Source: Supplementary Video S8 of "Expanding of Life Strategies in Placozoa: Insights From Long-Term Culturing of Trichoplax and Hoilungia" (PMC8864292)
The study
The authors keep four kinds of placozoans (small, flat marine animals with an upper layer, a middle layer and a lower, substrate-facing layer) in dishes for years, and describe their body shapes, feeding, movement and asexual reproduction under different food conditions.

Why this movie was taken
It is an example of an animal carrying one of the spherical structures that the authors saw in a small percentage of animals in ageing cultures with depleting food. It is a single-panel transmitted-light view with no fluorescent marker. Printed labels with arrows mark the sphere (white), folded lower layer (blue), lower layer (yellow) and algae (green; algae are the food); the labels hold the same positions in the first and last frames, so an arrow may not stay on its target. The species is not stated for this movie; it is probably Trichoplax adhaerens. Frame interval, playback speed and scale are not given; many frames are duplicates.

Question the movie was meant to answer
How are the sphere and the body layers arranged in such an animal, and what does each part do over time?

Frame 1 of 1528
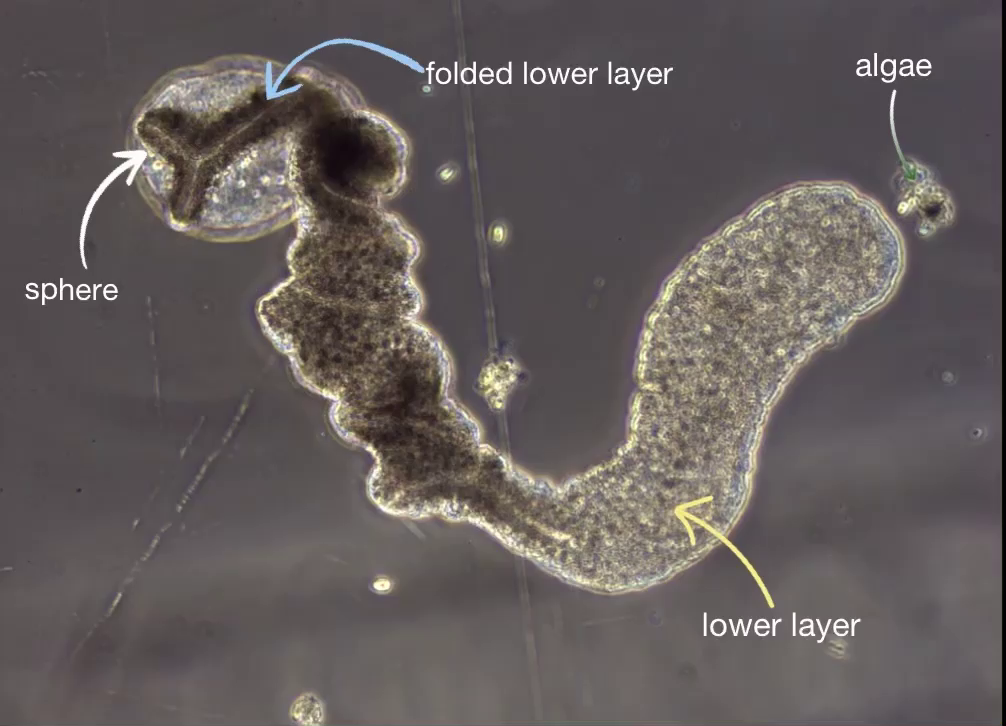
This placozoan is a ribbon of cells with no gut, muscles or neurons. In Trichoplax, the thin upper layer contracts quickly, a middle layer of branching fiber cells bridges the two epithelia, and the thick lower layer does most of the work: its cilia carry the animal over the substrate, while its gland and lipophil cells secrete and digest algae externally beneath the body. The movie asks how a spherical structure, seen in a few animals from ageing, food-depleted cultures, fits into this plan, and whether the sphere and the crawling body behave differently.

Here the body is divided into distinct states. The broad end near an algal clump is spread flat, its lower layer evenly granular within a smooth, pale rim, as expected of tissue attached for gliding and feeding. The middle is narrower, darker and scalloped, so the tissue there is probably contracted or folded, stacking more cells in the light path. At the opposite end, a thin-walled sphere encloses lower layer folded into a dense Y with a pale central seam, probably where two faces meet. The clear spaces around it suggest a fluid-filled cavity. The folded tissue seems continuous with the ribbon through a dense, rounded neck, so this lower layer is probably lifted off the substrate and not feeding. One frame cannot show movement or whether the sphere will detach.

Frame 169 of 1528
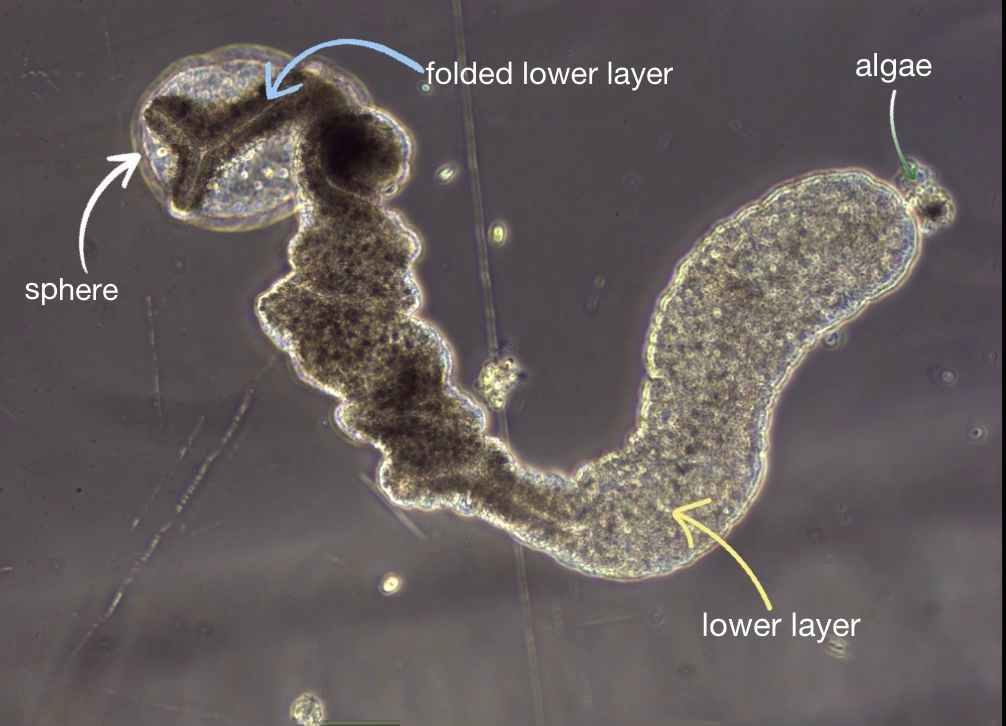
The flattened end is gliding, and it pulls the body rather than the whole animal travelling together. Its rim advances steadily and closes the gap to the nearly stationary algal clump, touching it late in the interval, while the outer bend is drawn in the same direction. This supports the earlier reading of this region as attached, locomotory tissue. In Trichoplax, cilia on the lower layer drive gliding by repeatedly contacting the substrate, and that probably powers the advance here. Contact alone shows neither digestion nor that the animal sensed the algae.

The pull reaches the nearest part of the scalloped middle, which shifts toward the gliding end, but the upper folds and dense neck move only about a quarter as far as the limb. The ribbon is probably taking up strain or slack along its length. The sphere is not the still end of the animal: its free side swings sideways, more than twice as far as the neck, and it turns slightly with its folded Y and seam kept. A pull passed through so quiet a neck does not easily explain this. Slow twisting of the neck, water movement or cilia on the sphere's wall could, but the movie does not separate them. The sphere contributes nothing visible to the crawl.

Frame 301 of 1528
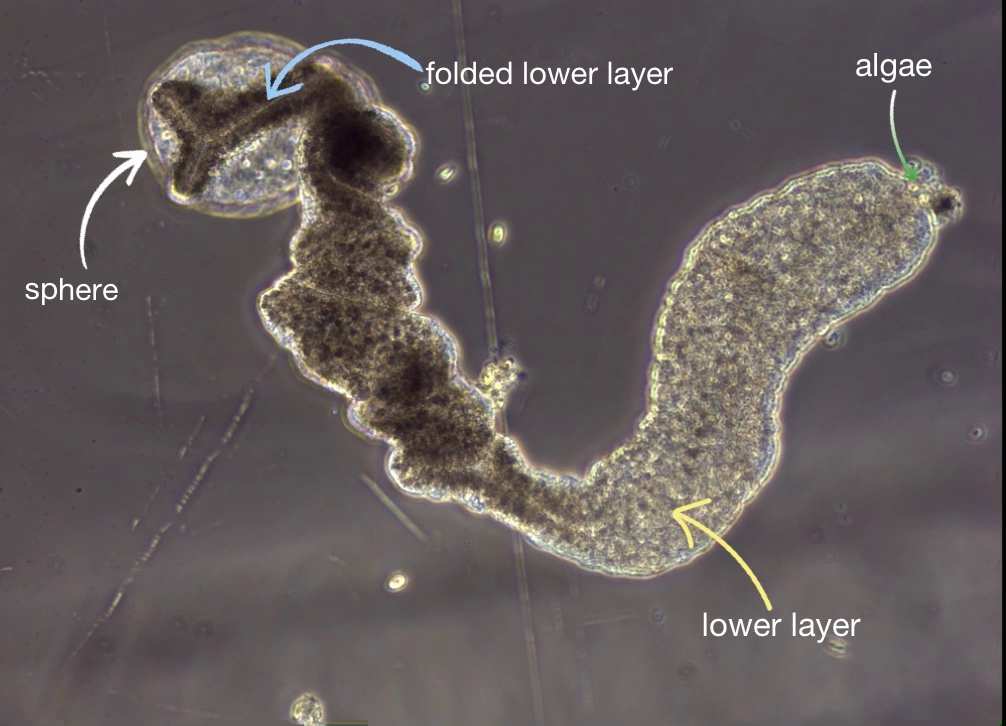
The gliding end keeps advancing and now meets its food: its rim pushes into the algal clump, the near part of which lies at or just under the margin while the dense part has been nudged ahead. In other work, Trichoplax stops its cilia over algae, and lipophil cells secrete the contents of their granules to lyse them [PMC4558020]. Here the advance has not stopped and the algae have not visibly broken up, so this is contact, probably with partial covering, rather than demonstrated feeding.

The pull still fades along the ribbon. The flat limb shifts clearly in the direction of travel and the nearer scalloped folds follow by less, keeping their creases, so the middle has not flattened out. The neck moves only slightly. The sphere, however, swings on about the neck by several degrees: its free side travels roughly four times as far as the neck and nearly as far as the limb, sideways to the nearest folds. The Y turns with the wall and keeps its arms and seam. That suggests a stiff, flexibly tethered structure, perhaps lifted off the substrate, turned by neck twisting, water movement or its own surface cilia rather than simply pulled along.

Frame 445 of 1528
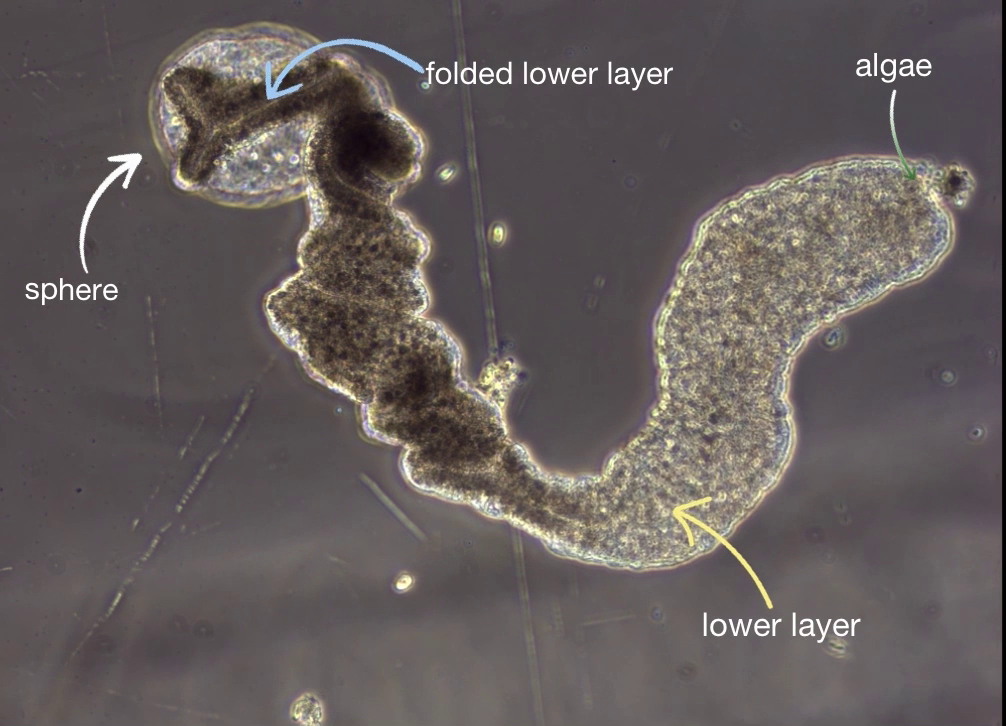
The crawl now tows the neck as well as the limb. The neck, which earlier barely moved, shifts toward the gliding end along with the scalloped middle. The limb and outer bend advance two to three times as far, so strain along the ribbon still absorbs much of the pull. The middle moves with its creases intact, suggesting that its folds are held by contraction or tissue adhesion rather than being simple slack.

The neck's dense lobe becomes more sharply outlined, with a clearer curved crease beneath it. Traction probably tightens or slightly twists this fold, though local contraction could do the same. The sphere is carried forward with the neck and also swings sideways relative to the crawl, so its free side covers about twice the neck's distance. Its wall, Y and seam turn together. Towing through the neck therefore explains only part of its movement.

The leading rim keeps creeping forward and comes to lie over some of the loose cells on the clump's near side, but the dense algae slide along its edge and stay intact. The animal is covering the outlying food while still pushing the main mass, with no visible lysis.

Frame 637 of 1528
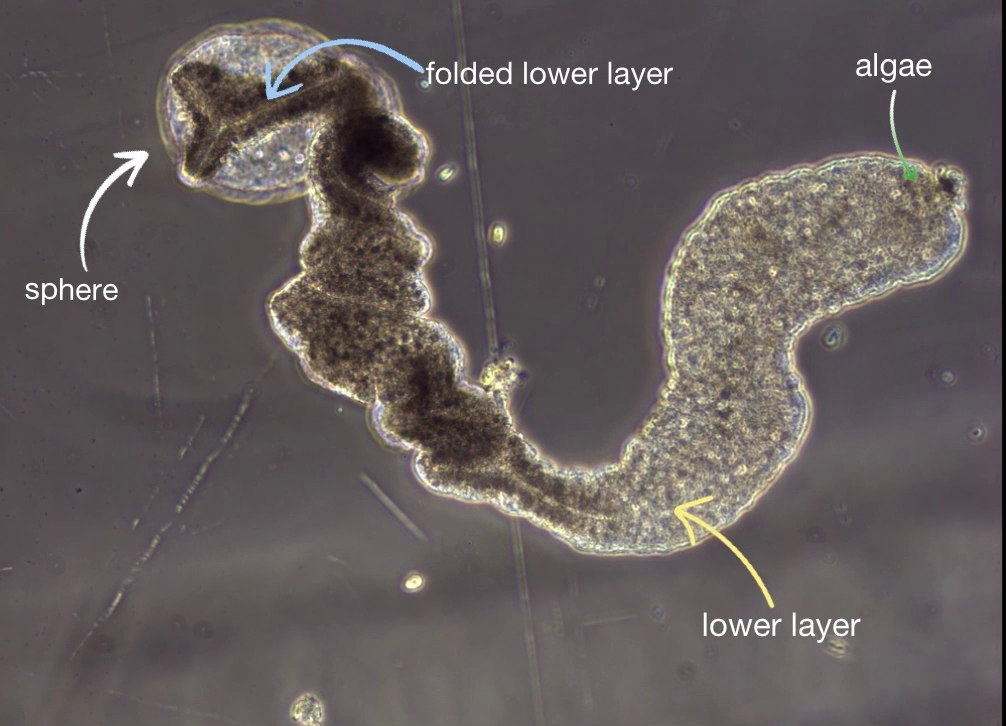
The gliding end has begun to ride over its food. The dense algae sit outside the rim for most of the interval, then late on they shift slightly back toward the animal as the rim advances, so their dense part now overlaps the margin. Cilia under the margin may be drawing the algae in, though the clump could simply be rolling or sticking to the edge. The rim slows as this happens but does not stop, and the clump remains compact, so a feeding pause and lysis are not shown.

The body behind lengthens its pull unevenly: the outer bend sweeps inward toward the line of travel, the nearest folds follow less, and the upper folds and neck barely move. A pale lengthwise crease becomes clearer where dark folded tissue meets the flat limb, probably because tension is gathering the layer into a longitudinal pleat.

The sphere turns a little farther about the neck, again moving more than the neck does, with its Y and seam intact.

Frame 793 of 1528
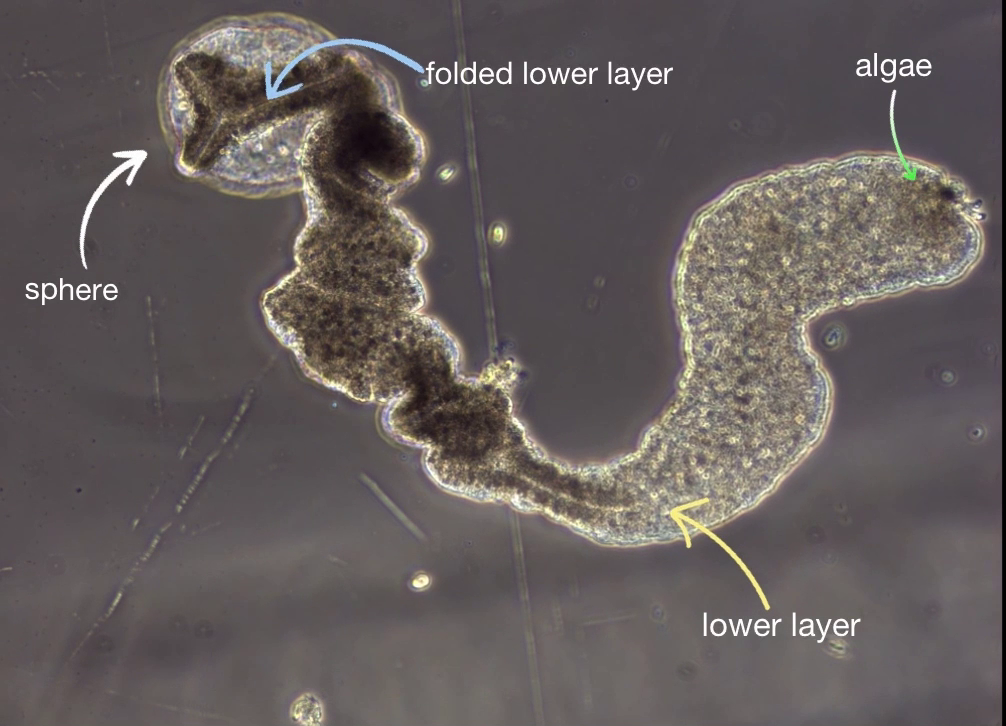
The gliding end now covers its food. The dense algae stay nearly in place while the rim advances past them, leaving only a small cluster of particles protruding at its edge. This strengthens the case for covering over pushing. The tissue just behind looks darker, perhaps from algae beneath or local thickening. The particles could be loosened algae or debris, so they do not demonstrate lysis, and the rim has not paused: it moves faster than it did while meeting the clump.

The ribbon is also being stretched between two ends. The flat limb and lower folds move forward, while the upper folds and neck drift slightly the opposite way. The join between the fold groups narrows and its dark crease sharpens, while the pleat reaches farther into the limb, as expected if tension concentrates there.

Towing alone cannot explain this: the rear probably resists through weak adhesion, contraction or its own ciliary drive, though elastic recoil or water movement could do the same. The sphere's free side does not follow the neck backward; it swings farther sideways, and the branching seam of its Y is clearer, probably because the fold has turned.

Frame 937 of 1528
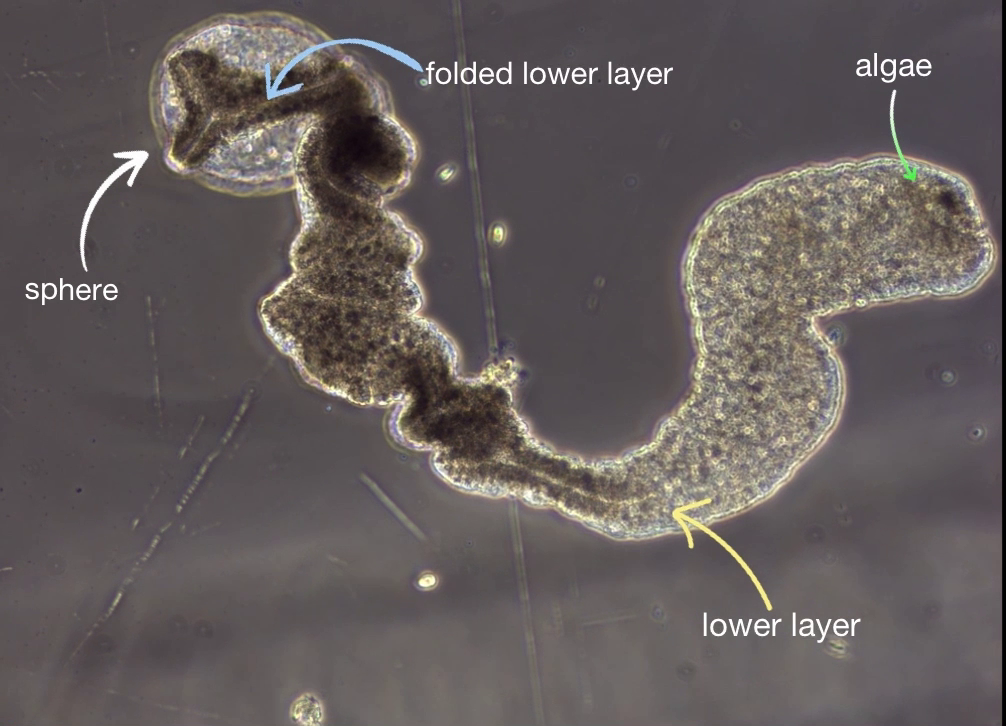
The gliding end finishes covering its food. The rim and the limb behind move on together at a steady pace, past the algae, and the protruding particles are taken under the margin. In other work, Trichoplax arrests its cilia over algae before lysing them [PMC4558020]. No such stall appears here, and a dense algal core remains beneath the tissue, so feeding arrest and lysis are still not shown.

The two ends continue to separate. The flat limb and the lowest folds shift forward, while the neck keeps drifting backward and the upper folds slide mainly along the ribbon toward the limb. The pleat lengthens slightly into the limb. The slow, continued backward drift could come from attached rear tissue crawling on its own cilia, but slow elastic relaxation, contraction or water movement would look similar. The sphere now moves backward too, somewhat farther than the neck, and keeps turning slightly, with its wall and folded Y nearly unchanged. It still looks like a tethered structure with some freedom about its neck.

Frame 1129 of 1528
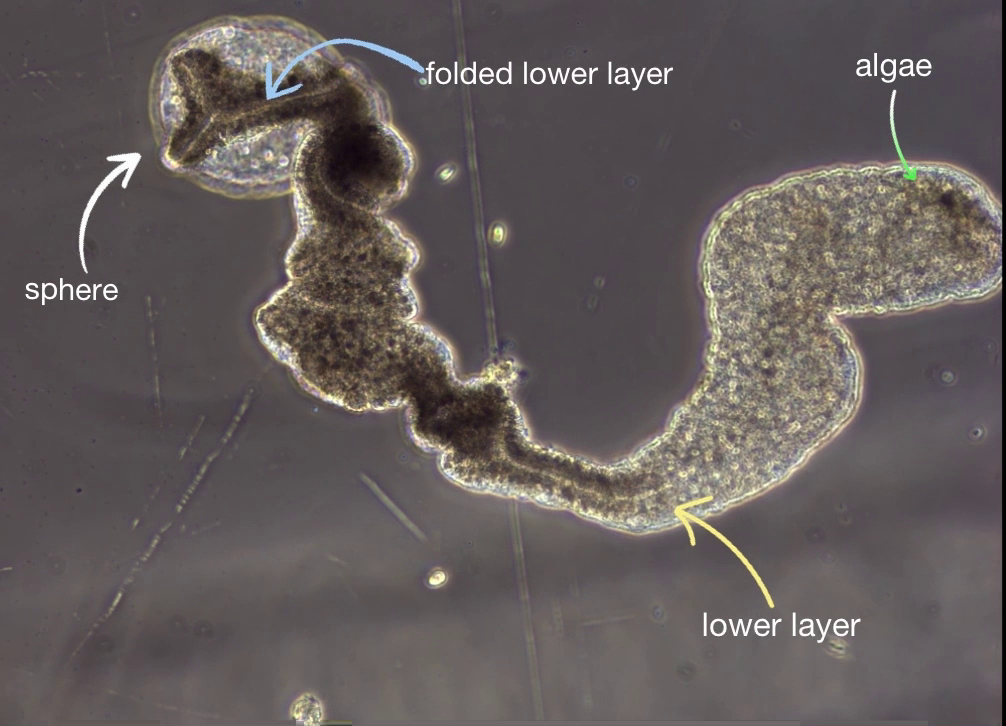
The gliding end keeps crawling over its meal instead of settling on it. The dense algal core stays almost fixed while the rim and limb advance, so it now lies farther behind the leading edge, which has left the view. This fits algae resting on the substrate beneath a lower layer whose cilia are still driving it forward. Diffuse dark material trails from the core toward the margin, perhaps algae being spread by the cilia or overlapping tissue, but the core itself stays just as dark. Lysis remains unproven.

The lower folds and pleat follow the limb by a smaller amount. The upper folds and neck also move, by about a third of the limb's distance, but mostly along the ribbon toward the flat limb and only slightly backward relative to the crawl. They are probably being drawn down the ribbon rather than holding firm. The sphere hardly shifts and turns a few degrees as the neck slides past it, so the joint between them is flexible. Within it, the pale seam shows more clearly along the Y's stem toward the neck, probably as the fold turns or its two faces align; the wall and fold otherwise persist.

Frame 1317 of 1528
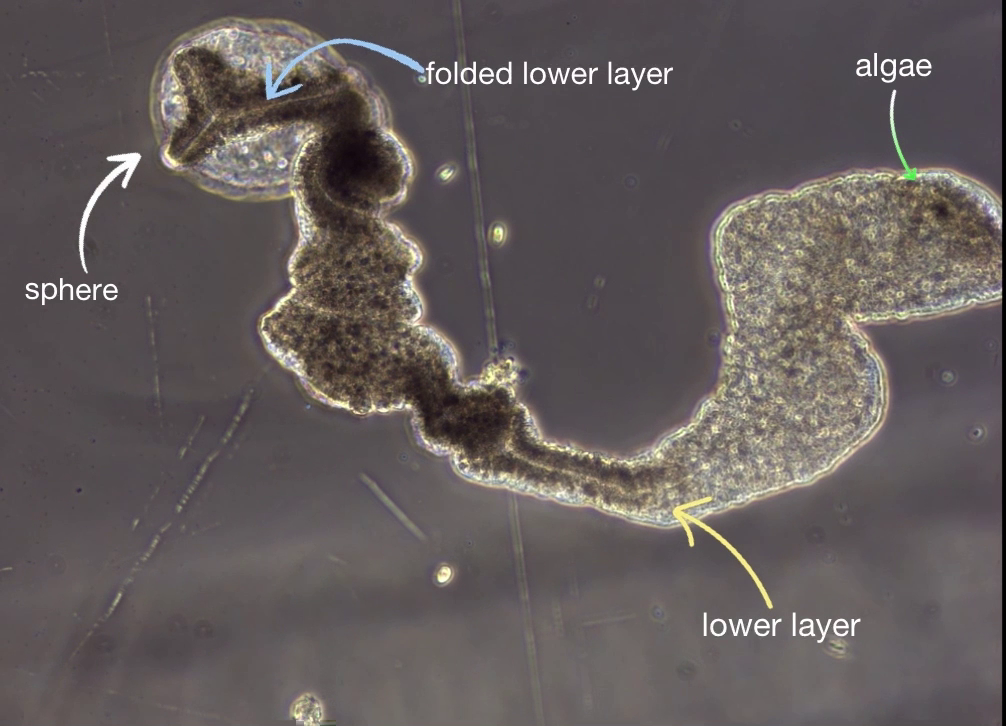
The attached limb is now driving itself forward rather than simply being pulled by the leading rim. Its bulging outer bend advances more than the front arm, so the bend is pushed up behind the arm and the kink persists. Traction from the front alone should straighten it. Cilia across the whole lower layer probably supply the thrust, although contraction could also reshape the bend.

Beneath the front arm, the dense algal core drifts only slightly, inward from the rim, as tissue passes over it. The core keeps its size and stays as dark as before within a diffuse dark patch. Some outlying algae may be loosening or spreading, but nothing here shows the main clump being lysed.

The pleat extends farther into the limb and the lowest folds follow. The upper folds and neck yield as well, sliding a short way along the ribbon and slightly forward, while the sphere hardly moves. The folded Y keeps its seam, and there is no sign of detachment. The rear still lags the limb, so it loads the ribbon, but the neck is not a fixed anchor.

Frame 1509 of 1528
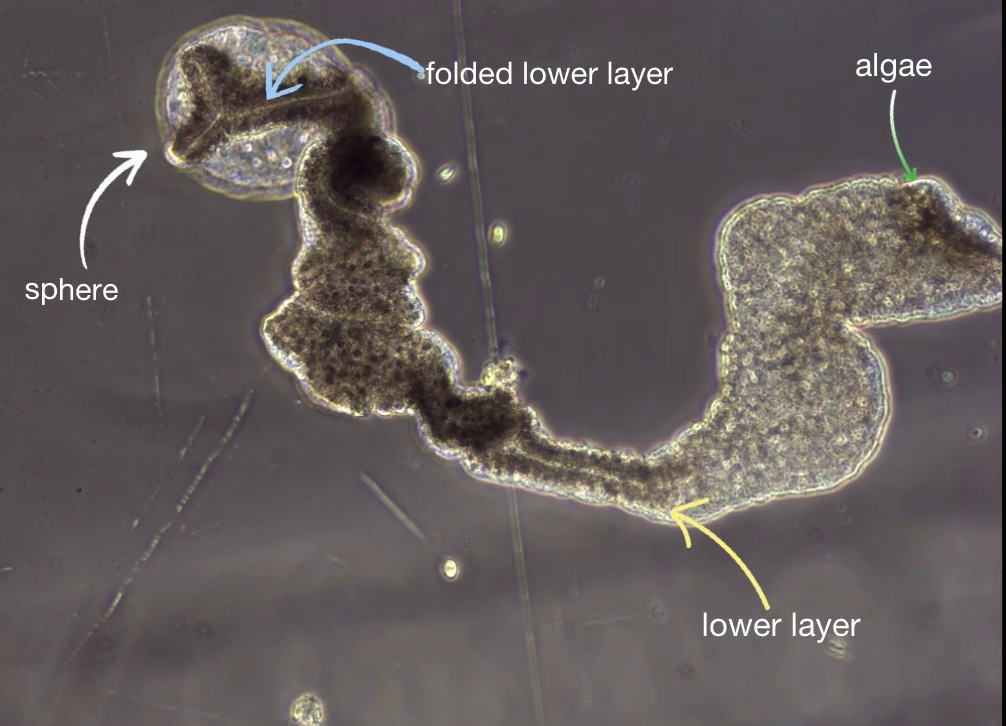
The leading arm stops over its food and buckles while the limb behind it keeps coming. Tissue in the arm ceases to advance early in the interval and then backs off slightly. Its smooth rim beside the algae draws inward and becomes scalloped, and the diffuse dark patch gathers into a sharp diagonal band with a pale margin outside it. The dense core shifts back with the infolding rim, farther than the arm tissue around it, and merges with the band, so the algae are probably caught in the fold.

Behind the arm, the outer bend and pleat still move forward, somewhat less than before. Thrust from behind could therefore buckle the stalled arm, and epithelial or fiber-cell contraction could add to it. In other work, Trichoplax stops gliding over algae and its lower surface forms deep invaginations after lysis [PMC4558020]. The stalled, folded arm resembles that, but there the whole animal pauses, whereas here only the front does, and lysis is not visible.

The lower folds advance about half as far as the pleat, and the neck and sphere less again, as expected of a pull fading along the ribbon. The sphere's wall, folded Y and seam persist, and it stays attached.

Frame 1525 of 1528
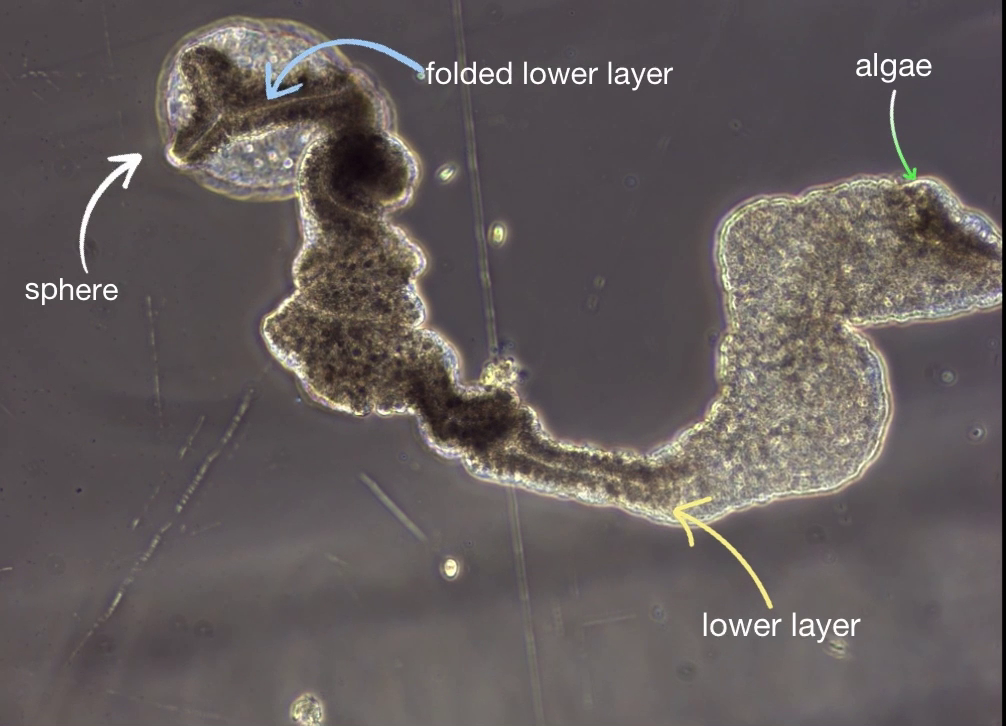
The animal continues as before over this very short last stretch. The outer bend and pleat still creep forward at about their previous pace, the front arm stays stalled and buckled over the algae, and the neck and sphere barely shift. So little movie passes that no new event can be read from it, but the contrast remains: the front is arrested over food while the limb behind still drives forward.

The movie ends with a division of roles. The flat lower layer crawled and covered algae, probably by ciliary drive, until its front stopped. The folded middle took up strain, and the rear at times resisted the pull or moved against it. The sphere stayed joined through the neck, keeping its wall and its Y of folded lower layer, and it turned about the neck almost as a rigid body instead of simply following it. It made no visible contribution to crawling or feeding. Algal lysis was never demonstrated, and nothing here shows whether the sphere would later detach, develop or be resorbed.

